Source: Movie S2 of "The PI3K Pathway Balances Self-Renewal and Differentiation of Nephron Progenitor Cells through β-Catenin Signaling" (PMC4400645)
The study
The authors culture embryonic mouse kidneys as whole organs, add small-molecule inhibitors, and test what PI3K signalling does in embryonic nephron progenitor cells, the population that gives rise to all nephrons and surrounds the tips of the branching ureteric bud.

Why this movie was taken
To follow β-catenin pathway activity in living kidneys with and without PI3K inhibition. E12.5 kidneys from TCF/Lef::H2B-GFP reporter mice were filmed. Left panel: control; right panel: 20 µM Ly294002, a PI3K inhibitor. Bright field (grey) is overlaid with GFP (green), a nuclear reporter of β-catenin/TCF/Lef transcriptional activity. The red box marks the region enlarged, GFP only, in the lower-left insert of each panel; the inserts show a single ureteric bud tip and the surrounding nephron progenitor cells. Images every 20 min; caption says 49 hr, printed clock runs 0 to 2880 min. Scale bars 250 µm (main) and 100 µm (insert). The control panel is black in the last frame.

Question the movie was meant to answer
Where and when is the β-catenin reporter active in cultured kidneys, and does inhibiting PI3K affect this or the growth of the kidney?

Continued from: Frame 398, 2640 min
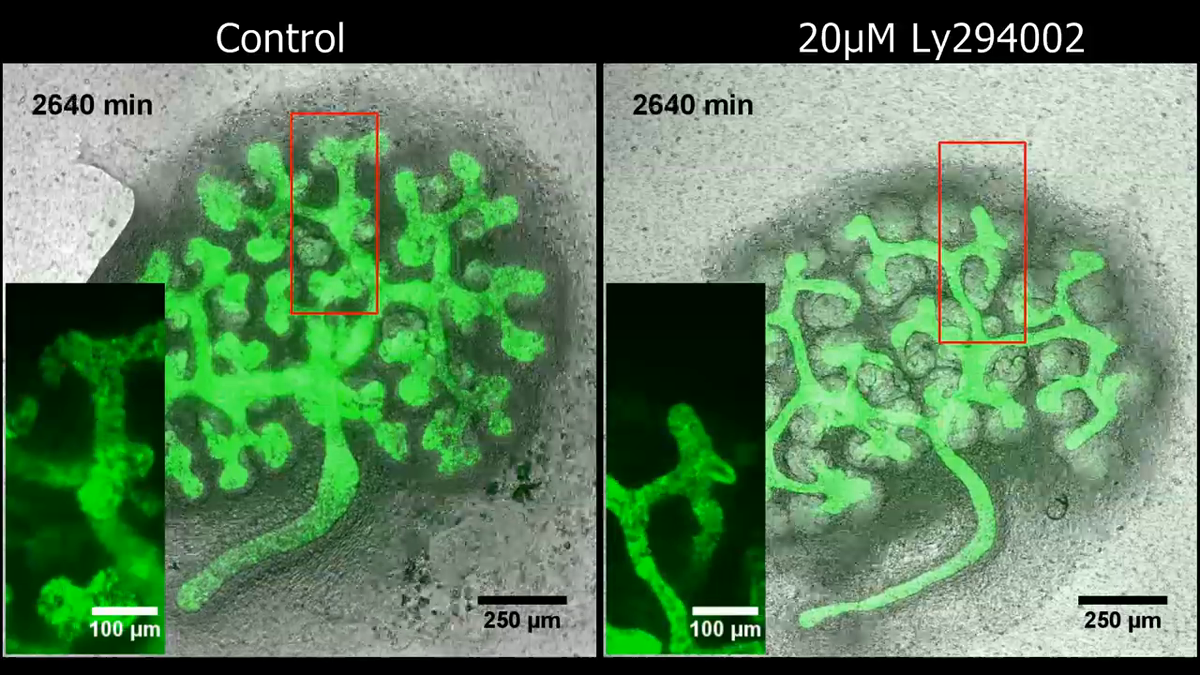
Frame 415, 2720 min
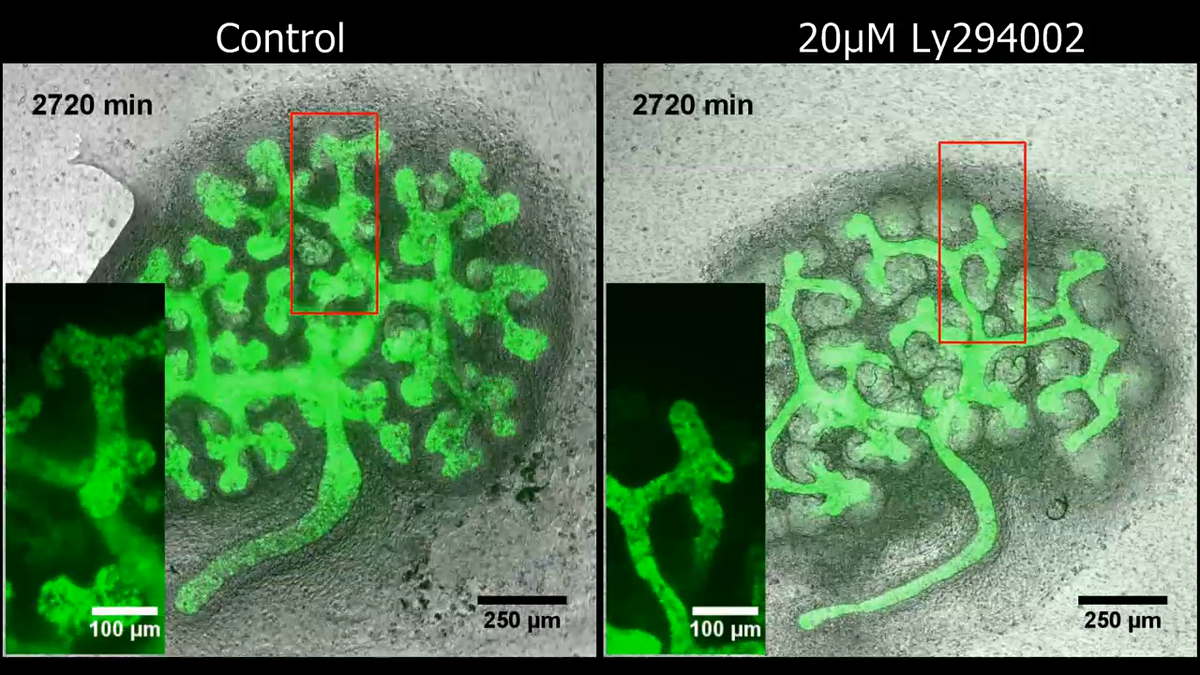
Neither kidney changes its branching visibly over these 80 minutes. Control tip cells hold the boxed T, with its shorter arm still curled down and no new cleft. Under PI3K inhibition the boxed finger stays slender and does not swell into an ampulla. An earlier round of branching took several hours, so this interval is too short to show that either bud has stopped, but the treated tips show no late recovery.

The nephron bodies also keep their positions and folded outlines in both explants, including those beyond the treated outer tips. The coiled body beside the control's boxed stalk gives only a dim haze in the GFP-only view, some of which could be glow from the adjacent bud, so any β-catenin activity in it is far below bud level. The thin loop beside the treated tip persists, which favours a stable structure but does not identify it.

Control lower-right tips remain a mosaic of bright and dim nuclei, so focus alone may not explain their weaker reporter; H2B-GFP dilution or lower β-catenin activity could contribute. The mesenchyme beyond the control's outer tips stays without distinct reporter, and the treated rim bodies keep only weak traces.

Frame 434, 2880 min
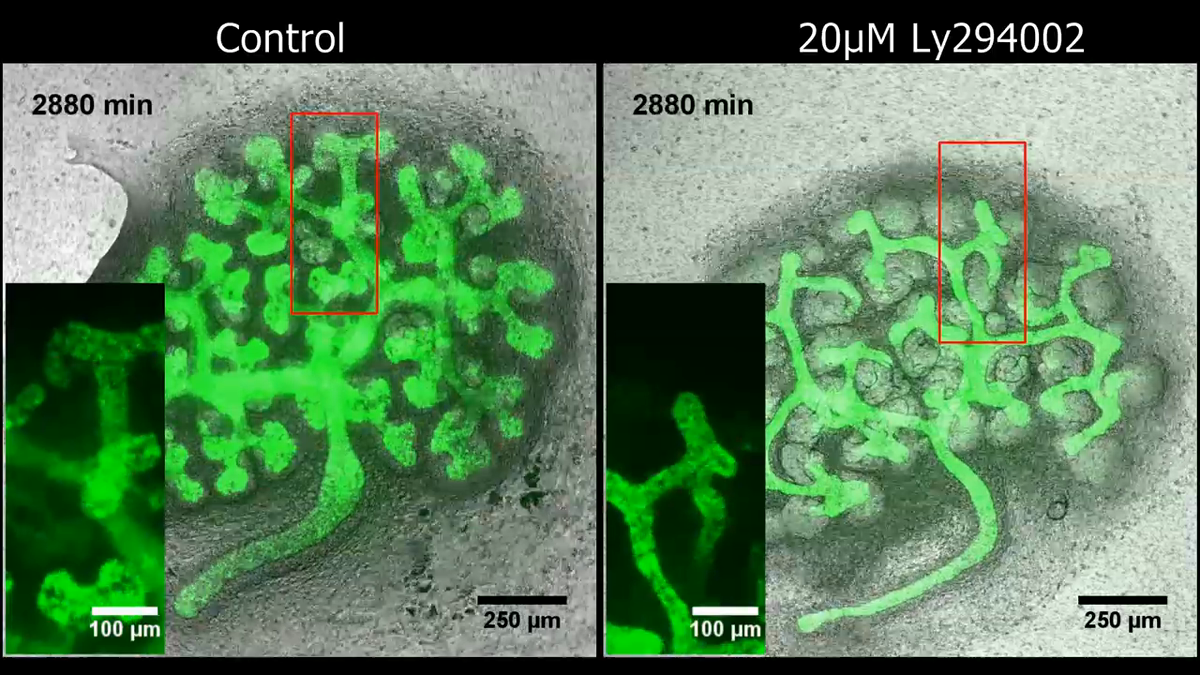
Both kidneys end this interval with their branching pattern essentially settled. Control tip cells keep the boxed T, its bar now a smoother, curved tube, without a clear new cleft. Under PI3K inhibition, the finger stays slender and the thin loop beside it persists, still unidentified. Nephron bodies hold their positions and folded outlines in both.

Over 48 hours, the control bud's visible area grew almost fourfold into a dense tree with broad ampullae, whereas the treated bud gained about half again by 1000 min and then added none, its branches thinning from about 71 to 40 µm. Its ureteric stalk is thin too, so reduced growth extends beyond the tips, consistent with weaker Ret–PI3K-driven proliferation or survival, though neither was measured. Nephron formation continued, arguing against a general arrest.

The reporter remains far brightest in the bud, dimming gradually in both insets, as dilution, lower activity or bleaching would produce. Outside the bud, weak reporter had appeared beyond treated tips, and rounded bodies now occupy that progenitor territory, while the control's outer tips still face plain mesenchyme. PI3K inhibition therefore probably lets progenitors activate β-catenin and differentiate early. One explant per condition and the lack of a progenitor marker limit the claim.

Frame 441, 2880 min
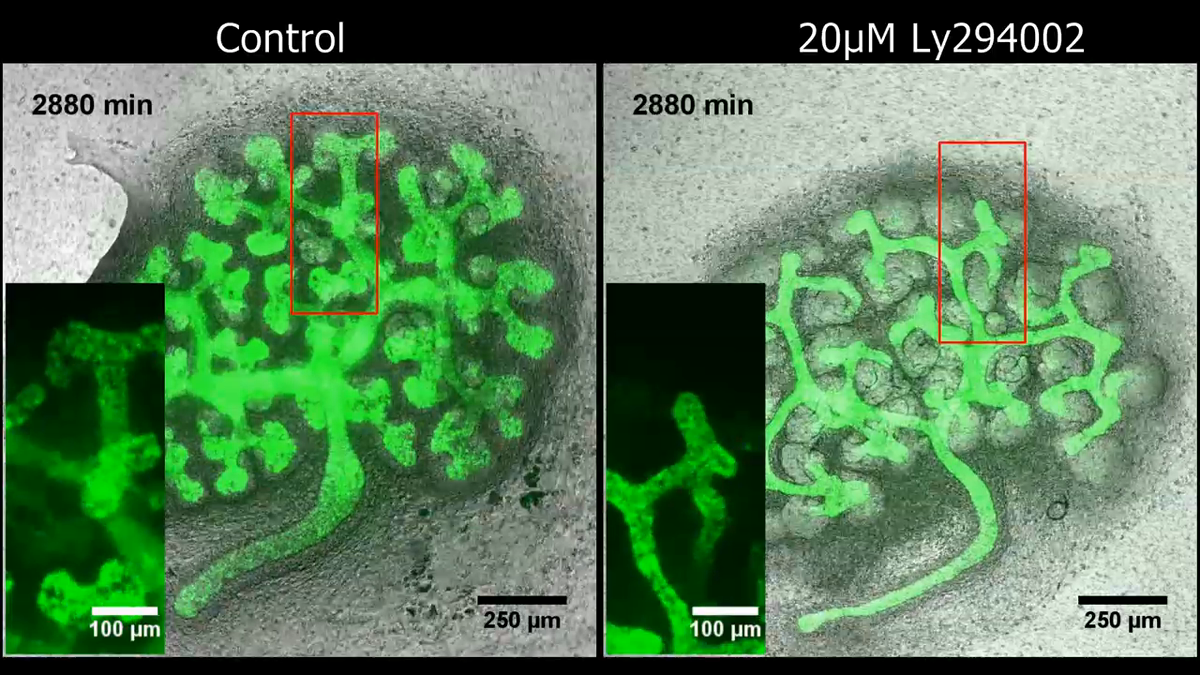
Neither kidney advances here: the clock stays at 2880 min and every bud tip and nephron body holds the same form, so this is the final time point held on screen. The stillness says nothing about whether growth or β-catenin activity has stopped.

The held view separates two reporter-positive structures on the treated boxed tip. A small side lobe on its outer face forms a bright rim around a dark centre, probably bud wall around a lumen. On the inner face, an open strand descends along the nephron body in the crook and dims away from the tip without rejoining the stalk. It could be a withering bud lobe or a nephron segment joining the bud; no marker separates these.

The endpoint comparison stands: the PI3K-inhibited bud is thinner and less branched. Nephron bodies are present in both kidneys, but only in the treated one do they lie beyond the outer tips, with weak reporter traces left in some.

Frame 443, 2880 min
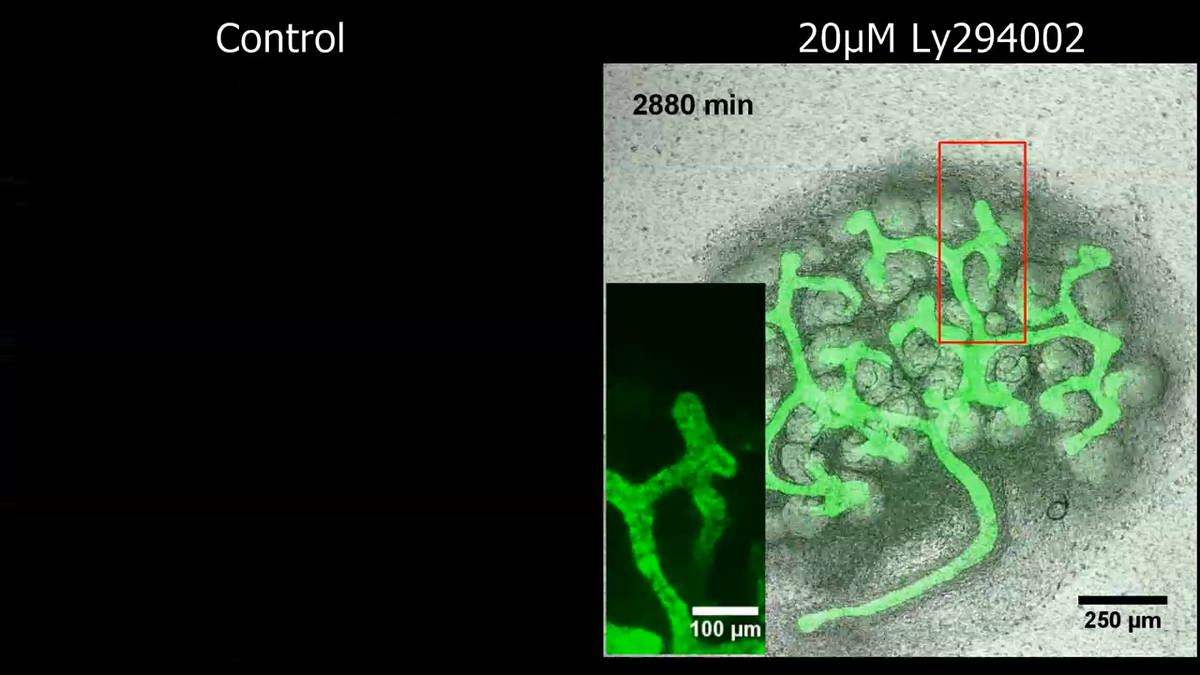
The treated kidney does not change: the clock stays at 2880 min, and its slender finger, reporter-positive strand and folded nephron bodies are all as before. The control's disappearance is its clip ending, not loss of reporter or tissue death, so the comparison rests on the preceding frame.

In that frame, a few rounded, granular bodies in the crooks beside the control's upper tips carry weak, speckled signal. They are probably nephrons, whose distal ends carry this reporter most strongly in other work (PMC4337611), though bud tips lying over or under them could contribute.

Overall, the PI3K-inhibited bud kept its reporter and went on branching for a time, but stopped gaining area and grew thinner with fewer ampullae. Nephron bodies still formed, and did so beyond the outer tips, after weak reporter had appeared there. PI3K therefore probably supports bud growth and restrains β-catenin-driven differentiation in the progenitors, although this movie does not mark progenitors themselves.

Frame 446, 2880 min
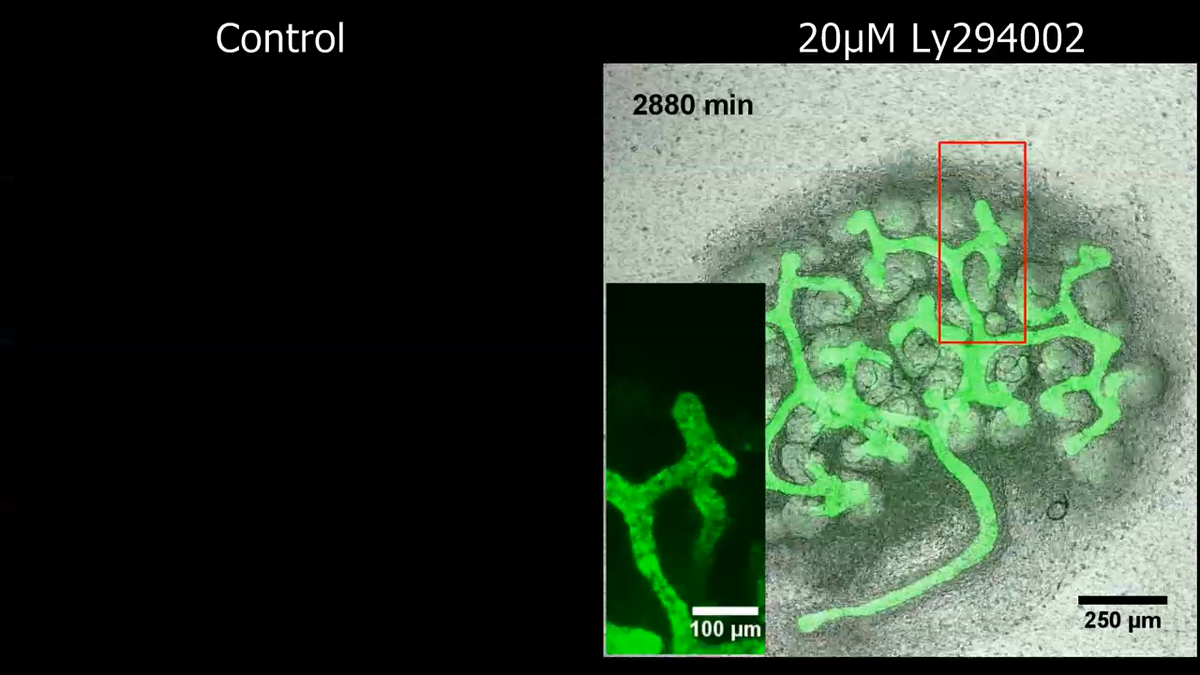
The PI3K-inhibited kidney does not change: the clock stays at 2880 min, and its bud tips, ureteric stalk and nephron bodies are identical to the previous frame. This is one time point held on screen, and the control panel is still blank because its clip has ended, so neither kidney adds evidence about growth or β-catenin activity.

The held view does show where the drug-treated kidney ended up. Rounded nephron bodies crowd the crooks of a slender ureteric tree that still carries strong reporter, and others sit along the rim beyond its outer tips, so 48 hours of inhibition left nephron formation and bud reporter in place while the bud stayed thin. Reduced Ret–PI3K signalling in the bud is a probable cause of the thin tree, though the drug reaches every tissue and Ly294002 also inhibits other kinases, including mTOR. The rim bodies occupy former progenitor territory, so loss of progenitors to early differentiation, with less GDNF for the bud, is another.

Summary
Ureteric bud tips branch in response to GDNF–Ret signalling from the progenitors around them, while bud Wnt9b both maintains progenitors and starts nephron formation (known from other work). At 0 min both buds had a few tips and strong TCF/Lef reporter. Both kept branching through about 1360 min while their mesenchyme spread. They then diverged: control tip cells built a dense tree with broad ampullae, including the boxed T from about 1480 min, and visible bud area rose almost fourfold. The PI3K-inhibited bud gained about half again by 1000 min, then none, its branches thinning from about 71 to 40 µm. Rounded aggregates, probably becoming renal vesicles, appeared beneath tips in both kidneys from about 1000–1360 min and later folded internally. In the treated kidney only, pale masses with weak reporter also formed beyond the outer tips, clearly by 1840–2080 min, and became rounded bodies along the rim. PI3K therefore seems to support bud growth and to restrain β-catenin-driven nephron differentiation among progenitors.

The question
The reporter is far brightest along the bud epithelium from 0 to 2880 min in both kidneys, dimming gradually in both insets; dilution, lower activity or bleaching could each do this. Nephron aggregates in both carry weak signal. Progenitor zones start with the same smooth haze, but from about 1280 min the treated boxed tip's outer flank holds weak reporter, about three times the control level at 1720 min, with spots separate from the bud by 1840 min. No such signal lies beyond the control's outer tips. PI3K inhibition thus probably activates β-catenin ectopically in or near progenitors, and clearly limits bud growth. A second control and inhibitor pair in the paper's companion movie shows the same growth difference. Limits are the missing progenitor marker, stable H2B-GFP, weak signal near bright bud, and Ly294002's other targets, including mTOR.

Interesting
1. Treated nephron bodies lie beyond the outer tips, where progenitors should remain. In the paper's companion fate-mapping movie, Six2 caps thin and fade under the same drug by about 2040 min while control caps persist, which supports early differentiation depleting the pool and perhaps starving the bud of GDNF. Confidence is moderate. Six2, Wnt4 and Lhx1 staining in these reporter kidneys, and blocking β-catenin alongside PI3K, would test it.

2. The control ureteric stalk widens while the treated one stays thin, so the growth deficit reaches beyond the tips. Its cause is uncertain. EdU and caspase-3 staining, plus bud-specific and progenitor-specific PI3K deletion, would separate proliferation, survival and indirect effects.

3. PI3K may act oppositely by stage: here its inhibition precedes weak reporter in progenitor territory, yet in formed nephrons the same drug lowered this reporter (PMC4337611). That could explain why the signal beyond treated tips fades as bodies mature, though H2B-GFP dilution would look similar. Confidence is low. Confocal imaging with a destabilized reporter would distinguish them.

